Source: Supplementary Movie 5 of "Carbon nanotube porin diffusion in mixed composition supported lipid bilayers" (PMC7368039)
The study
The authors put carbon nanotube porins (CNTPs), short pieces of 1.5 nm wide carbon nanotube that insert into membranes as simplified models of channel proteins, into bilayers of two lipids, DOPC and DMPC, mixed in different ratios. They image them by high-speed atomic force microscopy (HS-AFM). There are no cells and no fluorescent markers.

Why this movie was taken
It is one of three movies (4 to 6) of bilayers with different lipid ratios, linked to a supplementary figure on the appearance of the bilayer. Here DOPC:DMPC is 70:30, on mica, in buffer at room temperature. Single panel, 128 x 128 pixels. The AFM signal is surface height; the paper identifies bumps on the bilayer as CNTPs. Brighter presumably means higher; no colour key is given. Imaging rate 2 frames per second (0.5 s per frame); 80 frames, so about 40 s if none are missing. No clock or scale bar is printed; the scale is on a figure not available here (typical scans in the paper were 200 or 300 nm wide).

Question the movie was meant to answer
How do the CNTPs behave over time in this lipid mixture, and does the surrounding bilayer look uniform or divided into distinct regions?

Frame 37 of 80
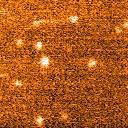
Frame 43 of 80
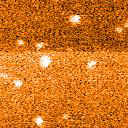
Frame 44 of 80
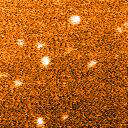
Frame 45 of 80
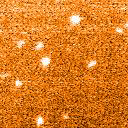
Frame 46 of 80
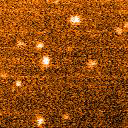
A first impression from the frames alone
One CNTP leaves its site and the neighbouring tall porin gains bulk at the same moment. Seen: the upper-left porin is smeared at frame 37 and absent at frame 39 and in every later sheet. From frame 39 the tall upper porin is clearly broader and taller, and it stays enlarged to the end. Earlier notes put its bulk at nearly twice the previous value, a gain of about two thirds of what was lost, with no other bump changing. Inference: the freed CNTP crossed the fluid lipid and was captured by a neighbour, forming a pair. This would be capture after unpinning in a field where everything else is confined. The transit is not resolved. Removal or sinking of one CNTP with a coincident change in tip contact on the other remains possible.

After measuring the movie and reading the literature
Nanotube bump vanishes; its scan-line neighbour enlarges again
In one event in one height movie of short carbon nanotubes in an artificial membrane, a bump is lost over about two seconds and a neighbour about 76 nm away on nearly the same scan lines becomes almost twice as bulky within about a second, but that neighbour had already been enlarged at the start of the movie while the lost bump was intact, so capture of the lost tube is not shown.

This is one event in one of five movies, and its cause is untested. The tests that would settle it (raw heights, return scan lines, a rotated scan, a resolved transit) cannot be run on this file.

The pixel-level claim holds. I measured the two upper bumps and six others in all 80 frames, correcting drift and subtracting a per-row baseline. The upper-left bump keeps its bulk until frame 33, falls to about 0.4 by frame 36 and is gone at frame 39. In frame 36 it is cut off part-way through the scan. Its neighbour is at baseline at frame 37, grows from 38 and stays at 1.8-2.0 times its frame 7-33 value. None of the six other bumps enlarges comparably. The gain is about 0.6 of the loss, but display saturation means conservation cannot be judged.

Two facts weaken capture of the lost tube. First, in frames 1-6 the neighbour was already about 1.6 times its later baseline with the upper-left bump intact, and it shrank by frames 7-8. Second, long streaks along the scan direction flank the neighbour in seven of the eleven transition frames and two of the other 69, and pass at the six other bumps in none of those eleven. I chose the windows after looking. Only two of the five loss frames pass the threshold, and frame 23 is streaked without any size change.

The bumps are about 76 nm apart, nearly in line with the scan. Diffusion values plotted at this lipid ratio imply only a few nanometres per second, so an ordinary embedded tube would not cross in time. A tip that pushes or carries the tube would explain the truncation, streaks and shared rows; HS-AFM tips can disrupt even strong bonds. Yet the upper-left bump shifted along the slow axis, not toward its neighbour, before vanishing. I put tip-assisted transfer at about 40%, independent switching of the neighbour with separate loss at 35%, thermal capture at 15%, and artefact or debris at 10%.

No second case was found. A search that recovers this event gave none in Movie 2 and three hits in Movie 1 that fail on viewing; Movies 4 and 6 had nothing testable.

The paper does not report the event in the parts I read; it uses this movie to show an unseparated bilayer. The nearest opened work is simulated nanotube clustering. What is new is a single imaged loss-and-gain event, likely shaped by the tip.

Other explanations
1. UR switches reversibly by itself (gaining or losing an unseen mobile object, or changing protrusion) while UL is lost separately: about 35%. For: UR enlarged in frames 1-6 with UL intact, streaks then too. Against: the upward step follows UL's loss within 1-2 frames; five isolated bumps elsewhere show no lasting upward step above 1.31x.
2. Spontaneous unpinning, thermal crossing and capture by UR (the first reader's reading): about 15%. For: order of events; simulated nanotube clustering in lipid membranes. Against: needs motion far faster than plotted at this ratio; streaks; early enlarged state.
3. Tip change, display scaling or feedback artefact producing UR's gain: about 7%. Against: other six bumps do not enlarge and the gain persists for 42 frames.
4. UL leaves and the tip deposits lipid or debris on UR: about 3%. Not separable from transfer with these data.

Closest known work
Nearest opened: PMC10880049 (passages): coarse-grained simulations in which nanotubes in lipid membranes readily cluster with lipid trapped between them. Same idea of association; differs in being simulation, free membrane, no tip, no pinned site. Left as new: one imaged loss-and-gain event, with pairing itself unproven.
PMC7496922 (opened, passages): HS-AFM scanning disrupts streptavidin-biotin binding, lateral tip forces implicated. Same kind of tip effect; differs in molecule and substrate, no transfer to a neighbour.
PMC12412613 (opened, passages): HS-AFM of FocA and GlpF clusters with association and dissociation in DOPC-containing bilayers. Same kind of event; proteins, not nanotubes.
PMC7368039 (opened): source paper; same movie, single-tube motion only.
PMC6255864 (abstract only): HS-AFM of annexin-V diffusion and oligomer sizes on membranes.

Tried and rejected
Row-median flattening hid long streaks; a first long-run detector found only six runs. A block-based detector missed the clear frame-38 streaks but flagged frame 23; the flank index catches 38 and scores 23 below threshold (75). Neither is definitive. Drift rejected as the cause: shared by all bumps and corrected. Colour nonlinearity rejected as the cause of UR's gain: three readings agree on it. Repeated frames rejected: all successive frames differ. Two-lobe structure at the enlarged site: looked for, not resolved. Three merger hits in Movie 1 rejected on viewing.

